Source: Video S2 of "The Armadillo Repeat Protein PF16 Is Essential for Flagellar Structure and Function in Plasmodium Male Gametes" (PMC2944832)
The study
The authors delete the gene PF16 in the mouse malaria parasite Plasmodium berghei and study its role in the male gamete. This is the parasite's only stage with a flagellum, and the thin gamete consists almost entirely of it. In other organisms PF16 is a protein of the central apparatus of the axoneme (the flagellum's microtubule core).

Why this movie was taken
It shows a pf16 knockout male gamete, to be compared with a separate wild type movie. Which of the two knockout clones is shown is not stated. Infected mouse blood was put in exflagellation medium with xanthurenic acid, spun down 15 min after activation, and the supernatant with released male gametes was mounted on a slide. Single panel, transmitted light, greyscale, no fluorescent marker; the methods say phase contrast. No label points to the gamete. The printed clock runs from 0 to 9.896 s over 42 frames, about 0.24 s apart (the methods describe 5 s videos at 16 images per second, so the match is unclear). Scale bar present, length not given.

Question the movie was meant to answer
How does the flagellum of a male gamete without PF16 behave, in shape, beating and displacement?

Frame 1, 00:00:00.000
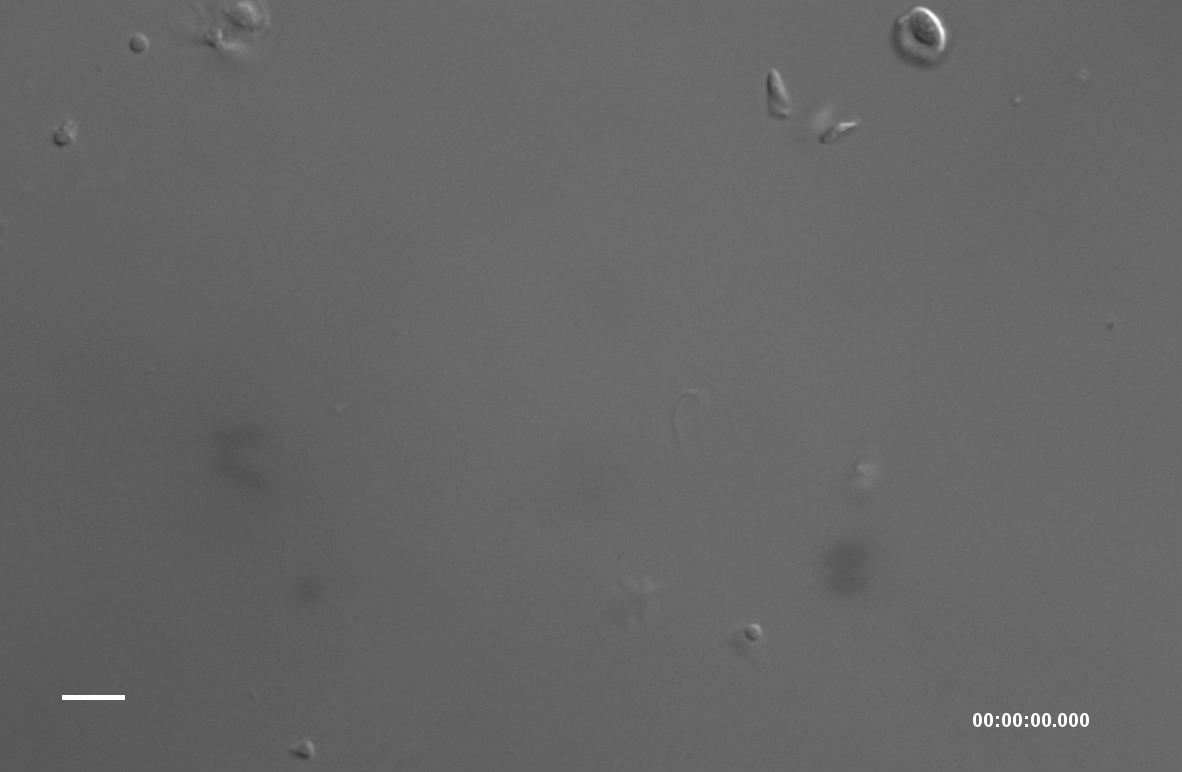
The system is the *Plasmodium berghei* male gamete, essentially a motile axoneme and a condensed nucleus enclosed by one plasma membrane. Xanthurenic acid helps trigger the male gametocyte to replicate its genome three times and build eight axonemes directly in its cytoplasm, normally releasing up to eight gametes within about 15 minutes. In a normal 9+2 axoneme, dyneins powered by ATP slide the outer doublets past one another. The central pair and radial spokes are thought to coordinate which dyneins pull, so that sliding becomes propagating bends that carry the gamete to a female. PF16 is an armadillo-repeat protein of the central apparatus; in *Chlamydomonas* its loss destabilises one central microtubule and paralyses the flagella. This movie asks what beating and displacement remain without it.

The likely gamete is the faint, thin filament lying free near the centre of the field, away from the blood cells and debris. It is bent into a smooth hook, with a long, gently curved shaft and a tight turn at one end. If this is the gamete, the knockout can still assemble and release a flagellum. One frame cannot show whether the hook is a moment in a beat or a fixed curvature, and the central pair is far below optical resolution.

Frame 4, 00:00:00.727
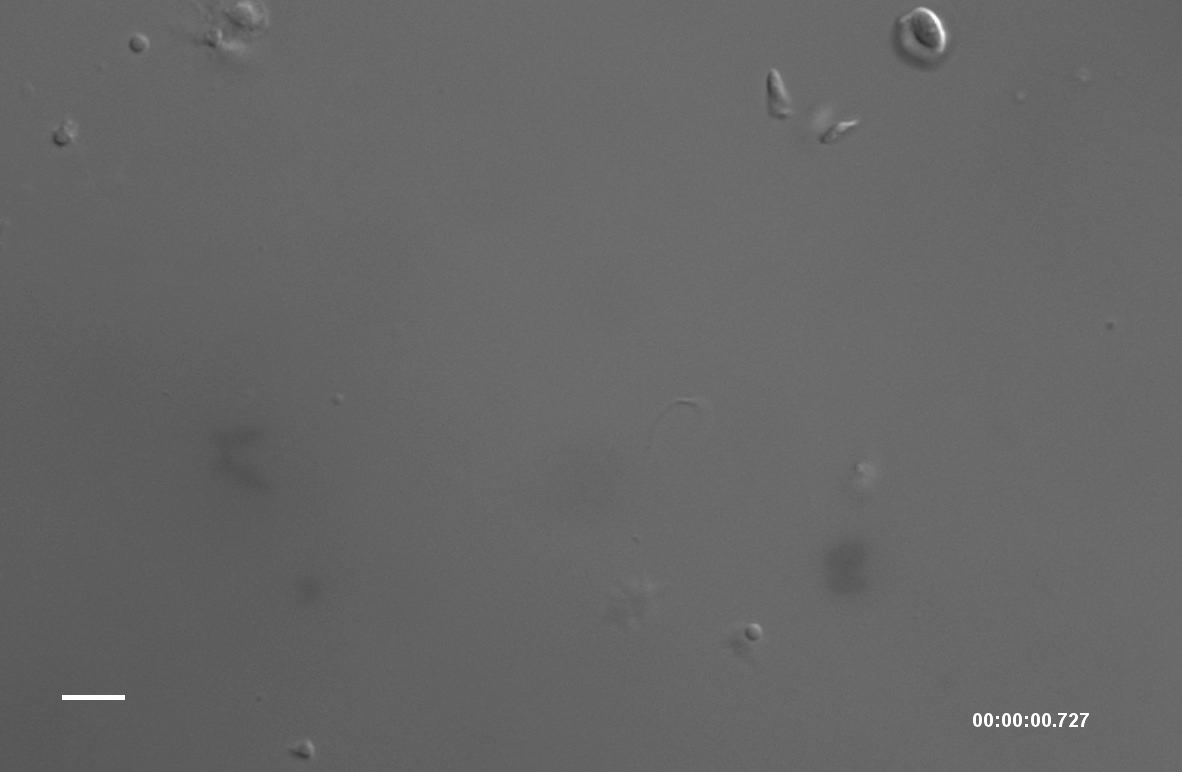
The gamete appears to be actively bending, so its axoneme probably still has working dyneins without PF16. Its hook opens steadily into a broader arc, the tip of the longer limb swinging outward by about 40% of the scale bar by 0.727 s. The other limb shows clearly only at 0.486 s, curling inward so that the gamete forms an inverted U, and it is faint before and after. Whether that limb closes and reopens or only passes through focus cannot be told. A rigid, fixed hook is less likely, although a curved filament rolling in depth could account for part of the change. Brownian motion should barely turn a filament this long in a quarter of a second.

The bending moves the gamete very little. The crown of its curve stays within a fraction of the scale bar of where it began. One curve dominates each view, with no clear train of bends passing along the flagellum. Dyneins may be sliding doublets without the coordination needed for a propagating wave. Normal gametes are reported to beat either fast, about five waves per second, or slowly, about one (PMC4150949); at about four images per second a fast beat would be undersampled, so neither frequency nor wave direction can be read.

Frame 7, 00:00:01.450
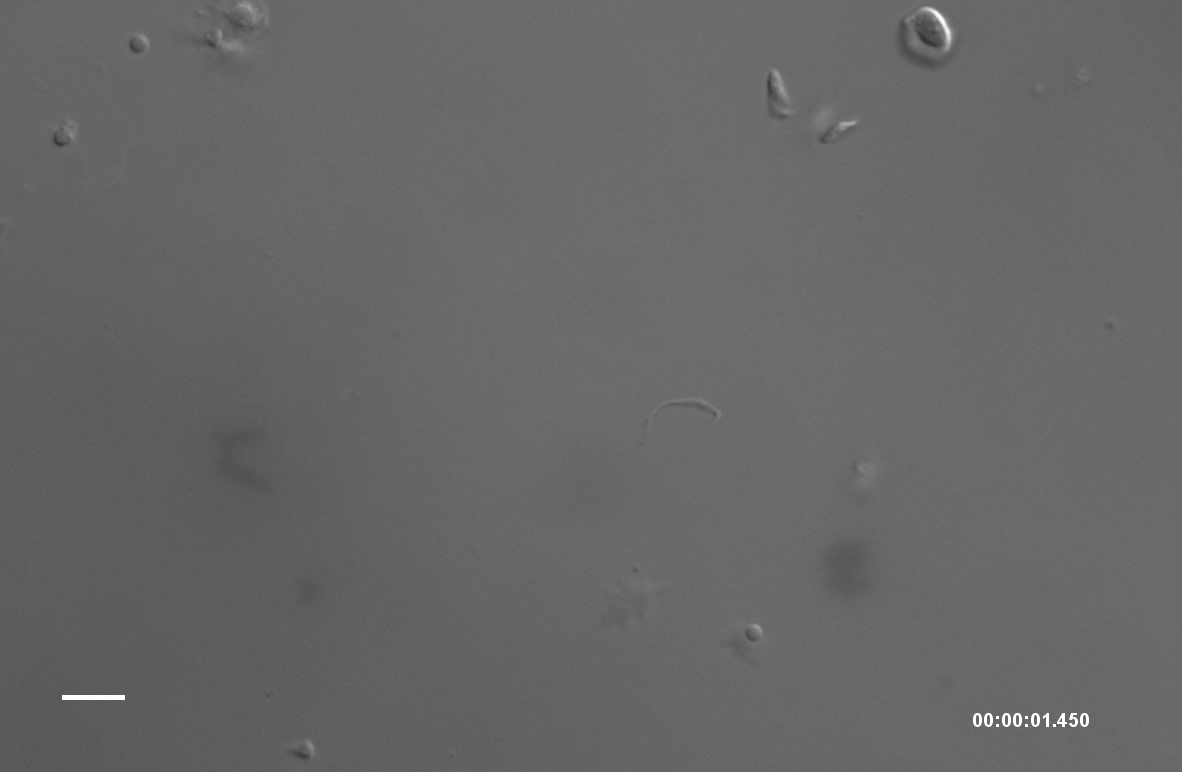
The knockout gamete holds almost the same bend for this whole interval. It stays an arch curved to the same side, and no reverse bend or travelling wave is visible along it. The change is slow: the shorter limb, faint and turned downward at first, gradually becomes distinct, and by 1.450 s the crown has flattened into a broader arch ending in a short, down-turned tip. That limb may be straightening, or the filament may be rolling into the focal plane. This stretch therefore supports active beating less strongly than the earlier one.

The gamete makes no measurable progress: its crown stays put while small free particles nearby shift farther. A persistent one-sided curve would fit dyneins biased to one side of the axoneme and failing to switch, as might happen without a working central apparatus, but this is a guess. Attachment to the glass could also prevent displacement. A beat locked to the sampling interval could mimic a held shape, though the gradual change makes that less likely.

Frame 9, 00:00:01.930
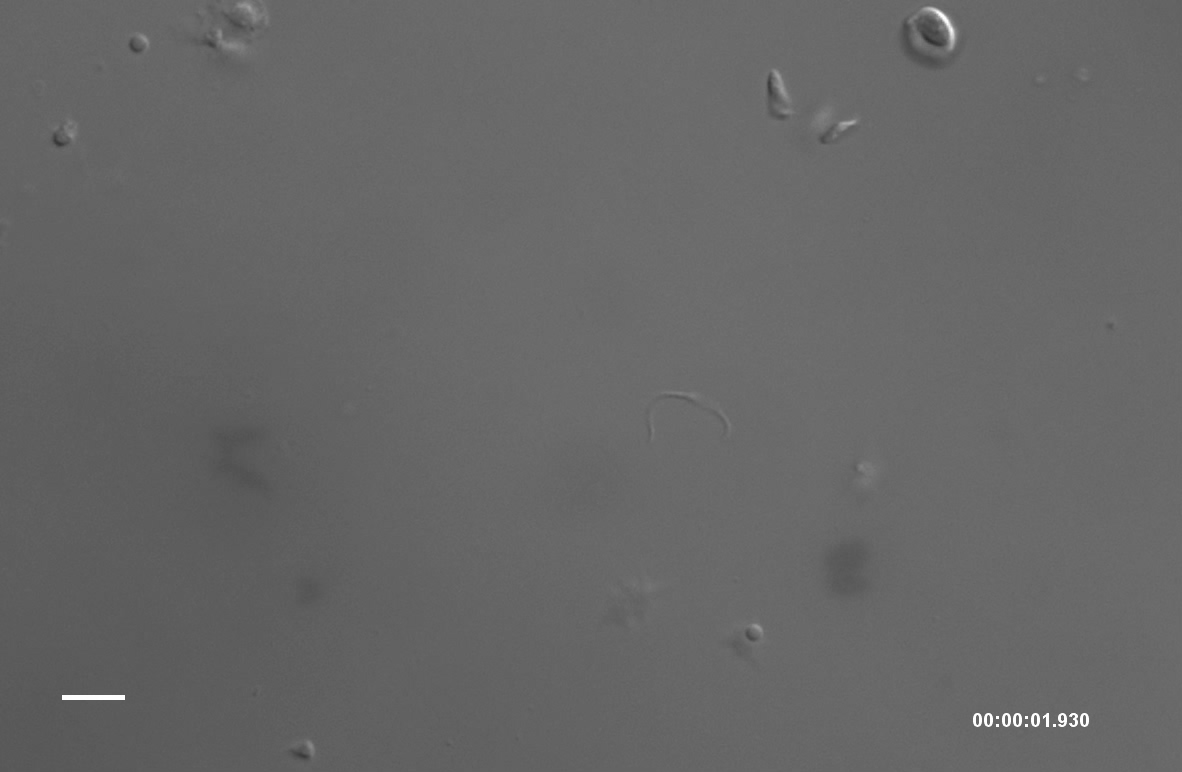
The knockout gamete keeps its one-sided arch and slowly reshapes it without swimming away. By 1.690 s the limb that had ended in a short, down-turned tip reaches farther outward and down, and by 1.930 s both limbs hang clearly from a crown that has shifted by only a fraction of the scale bar. The opposite tip stays almost in place.

More of the flagellum is visible now than at 1.450 s. An assembled axoneme would not lengthen in half a second, so part of it was probably tilted out of focus and has rolled into the focal plane. The short limb noted earlier was therefore more likely foreshortened than straightening.

The crown still curves the same way, with no reverse bend passing along it. This fits weak or poorly switching dynein activity without PF16, but passive rolling of a curved filament could explain much of this interval. The nearly stationary tip could be lightly attached to the glass.

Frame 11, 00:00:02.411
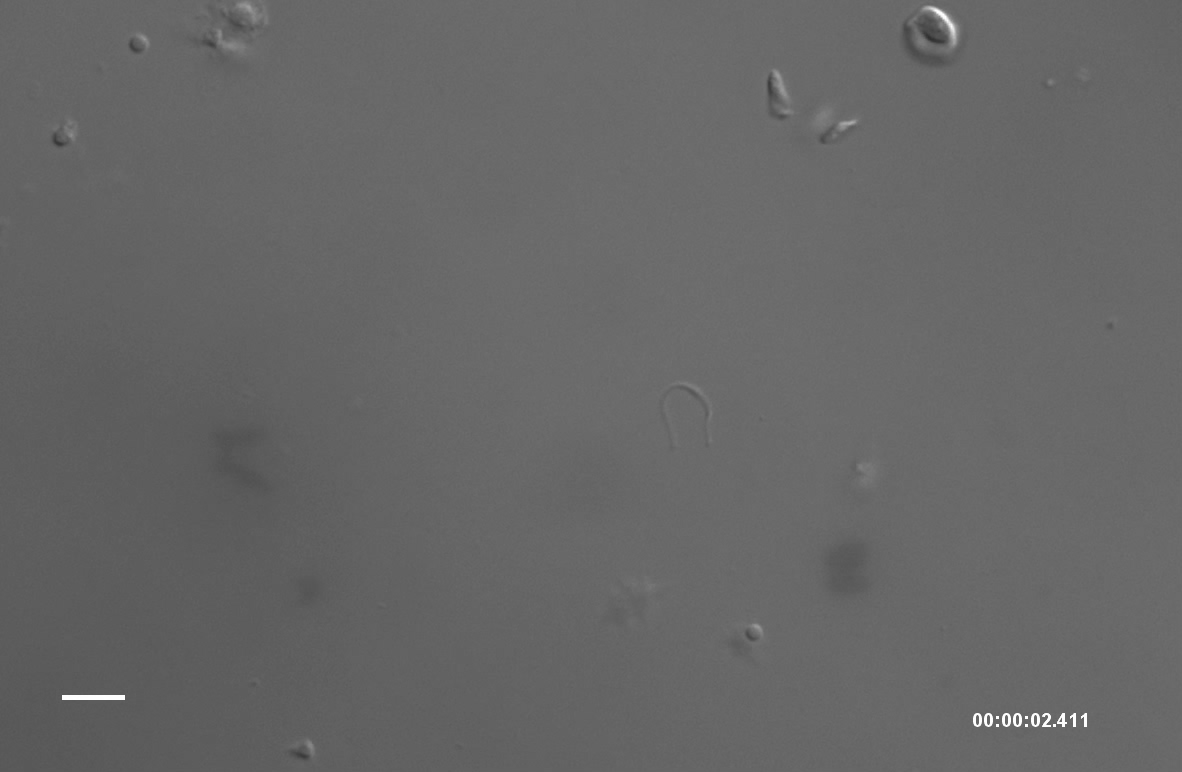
The knockout gamete appears to deepen its bend actively, so its axoneme probably still generates force without PF16. Between 2.170 and 2.411 s the broad arch closes into a narrow horseshoe, its limbs coming together to roughly half their earlier separation as the crown rises slightly. Both limbs are traceable before and after, with similar visible length, and the arch becomes taller as it narrows. Rolling of a rigid curve explains that poorly, so this supports real bending better than the previous interval did.

At 2.170 s one limb seems broken, with a dot near its expected end, probably because it passes steeply through the focal plane. The bend may therefore be partly three-dimensional.

The tip I suggested might be lightly attached has now moved inward, so it is not firmly anchored. This is the first clear closing of the bend, because here both limbs can be followed, unlike in the inverted U at 0.486 s. A bend that closes and opens without reversing could mean poor dynein switching, but one closing cannot show that. No reverse bend appears, and net displacement remains small.

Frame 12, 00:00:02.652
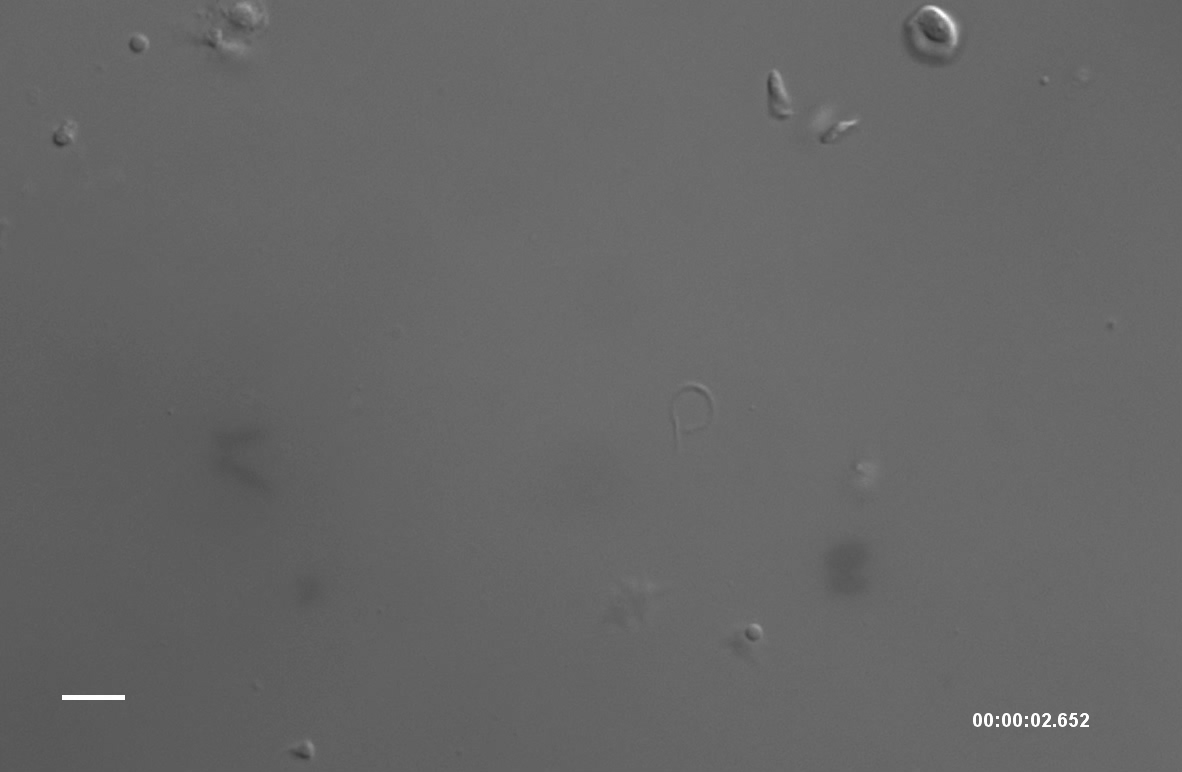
The knockout gamete carries its bend further into one limb, giving stronger evidence that its axoneme generates force without PF16. In 0.241 s the limb that hung nearly straight curls inward beneath the crown until its tip almost reaches the other limb, which stays fairly straight. The horseshoe thus becomes a nearly closed loop with a short stem. The traceable length stays roughly the same, so rolling of a rigid curve explains this poorly, although part of the loop may lie at a different depth.

The change is asymmetric. Curvature now reaches toward one tip, so bending may spread locally along the flagellum, which qualifies my earlier picture of one bend simply opening and closing. No opposite bend is visible behind it, as would be expected in a regular alternating beat. Dyneins on one side may remain dominant, but two frames cannot establish wave direction. The crown shifts only slightly, so this curling produces little displacement.

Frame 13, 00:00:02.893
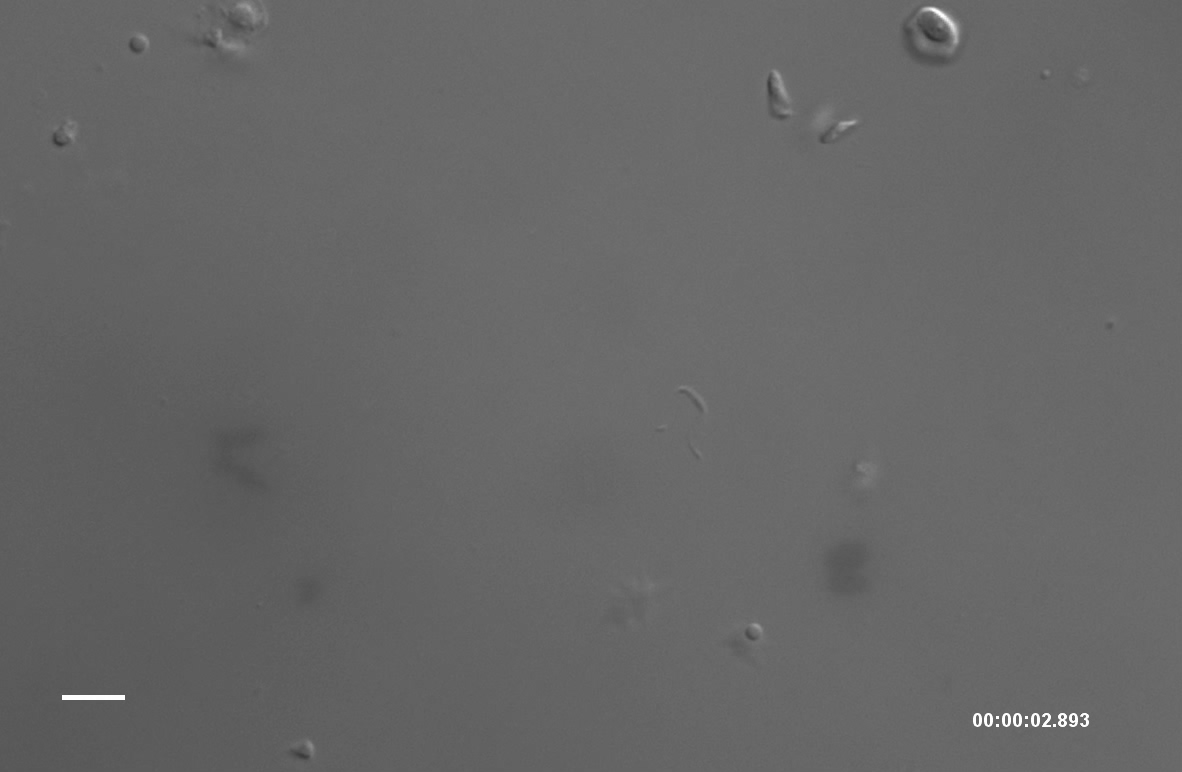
The knockout gamete changes shape abruptly and the near-closed loop of 2.652 s opens, so its axoneme probably keeps reshaping without PF16, although much of the flagellum cannot be seen at this moment. Three separate pieces remain: a sharp arc at the crown, a short slanted segment below it, and a small mark to one side. These are probably parts of one flagellum. Stretches running along one diagonal have weak contrast throughout this movie, whose relief contrast depends on orientation, and both missing stretches would run along it. The gaps therefore do not need movement in depth, though tilting out of the focal plane may add to them. Breakage is possible but not needed to explain them.

The lower segment slants outward, away from the inward curl seen before. If it joins the crown through the gap, the limb has uncurled and the flagellum may hold a weak opposite bend, the first hint of one, but a tilted or helical curve could project the same way. The unseen connections also prevent any reading of wave direction. The crown remains close to its earlier position, so this large change in shape again brings little displacement.

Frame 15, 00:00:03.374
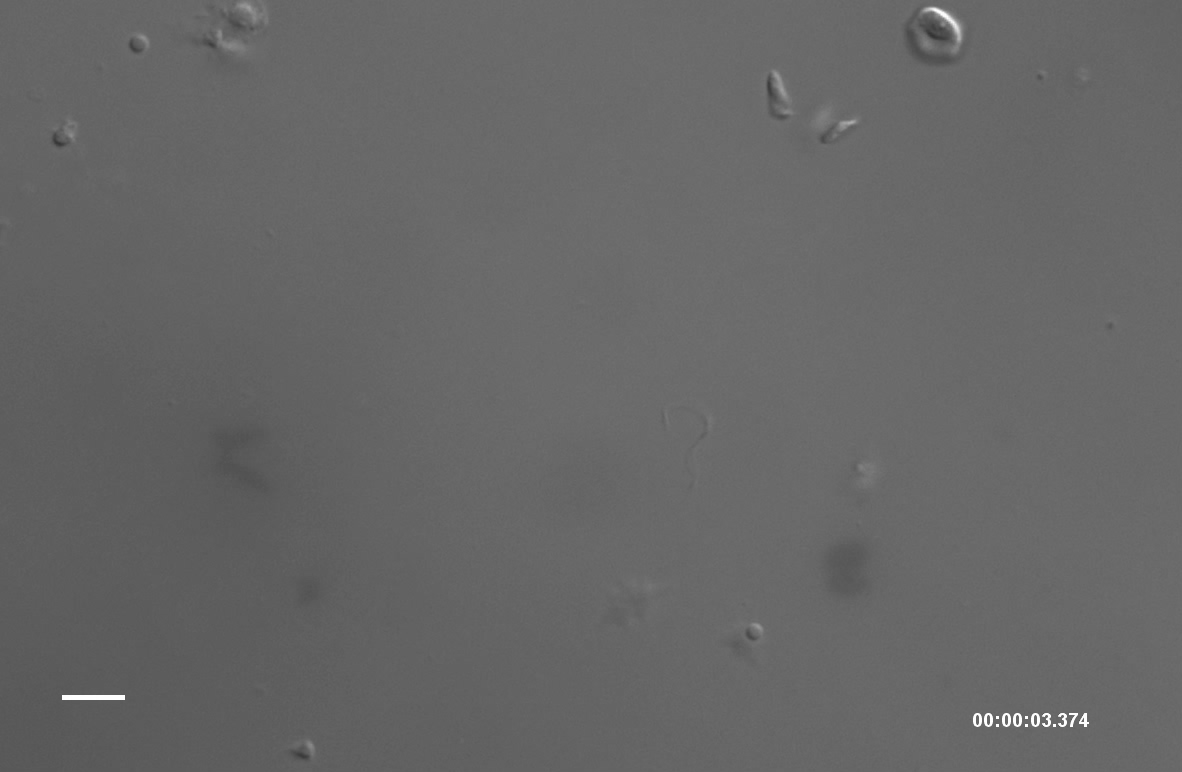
The knockout gamete now carries two opposite bends, so its axoneme can curve both ways without PF16. By 3.132 s the crown reopens into an arch, and the segment beneath it curves the other way. By 3.374 s crown and stem join in one faint, continuous question mark. This rules out the breakage I considered at 2.893 s and strengthens the hint of an opposite bend, correcting my earlier emphasis on one-sided curvature. At 3.374 s the last part of the stem also turns back slightly, perhaps a third, weak bend near the tip.

Dyneins on opposing sides may therefore still take turns, at least locally, although a twisted flagellum seen in projection could look similar. A row of alternating bends is what a travelling wave would look like in a single view, but the reverse bend stays at nearly the same place below the crown in both views. Nothing shows it moving toward a tip, and sampling is too sparse to exclude a fast wave. The crown moves about a third of the scale bar toward the stem, which could be slight drift or weak propulsion, but is not sustained swimming.

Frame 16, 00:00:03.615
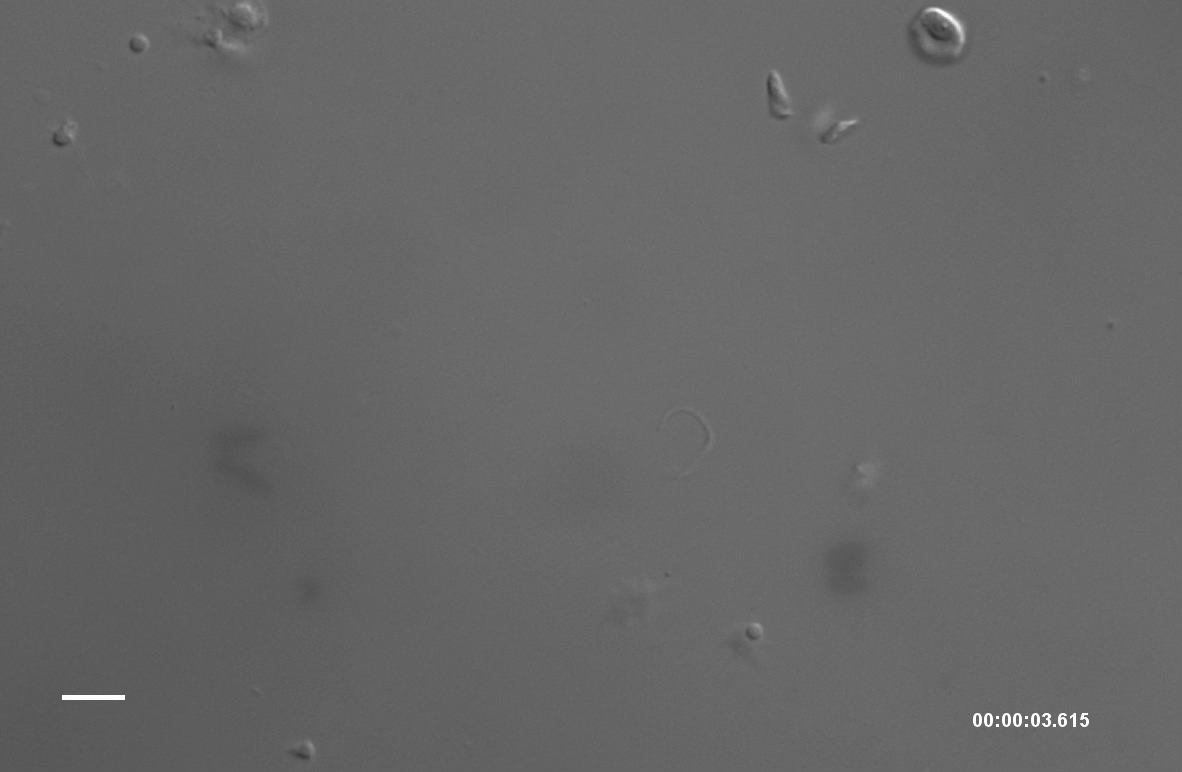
The knockout gamete loses its reverse bend within 0.241 s, and its flagellum returns to curving one way along the whole visible length. The stem that gave the question mark its opposite curve now sweeps inward beneath the crown, so the gamete forms an open C. The lower part is faint and probably slightly out of focus. A rigid, flat S-shape could not become a C simply by rolling, so dynein-driven bending is the likelier cause, although a twisted filament turning in depth could contribute.

The opposite curvature is therefore short-lived. It may have relaxed in place as dyneins on one side regained dominance, or passed off the tip between images; these frames cannot separate the two. Repeated return to the same-handed arch still fits a bias in dynein activity without PF16, with some switching remaining. The crown and the limb beside it stay almost where they were, so this reshaping again produces no clear swimming.

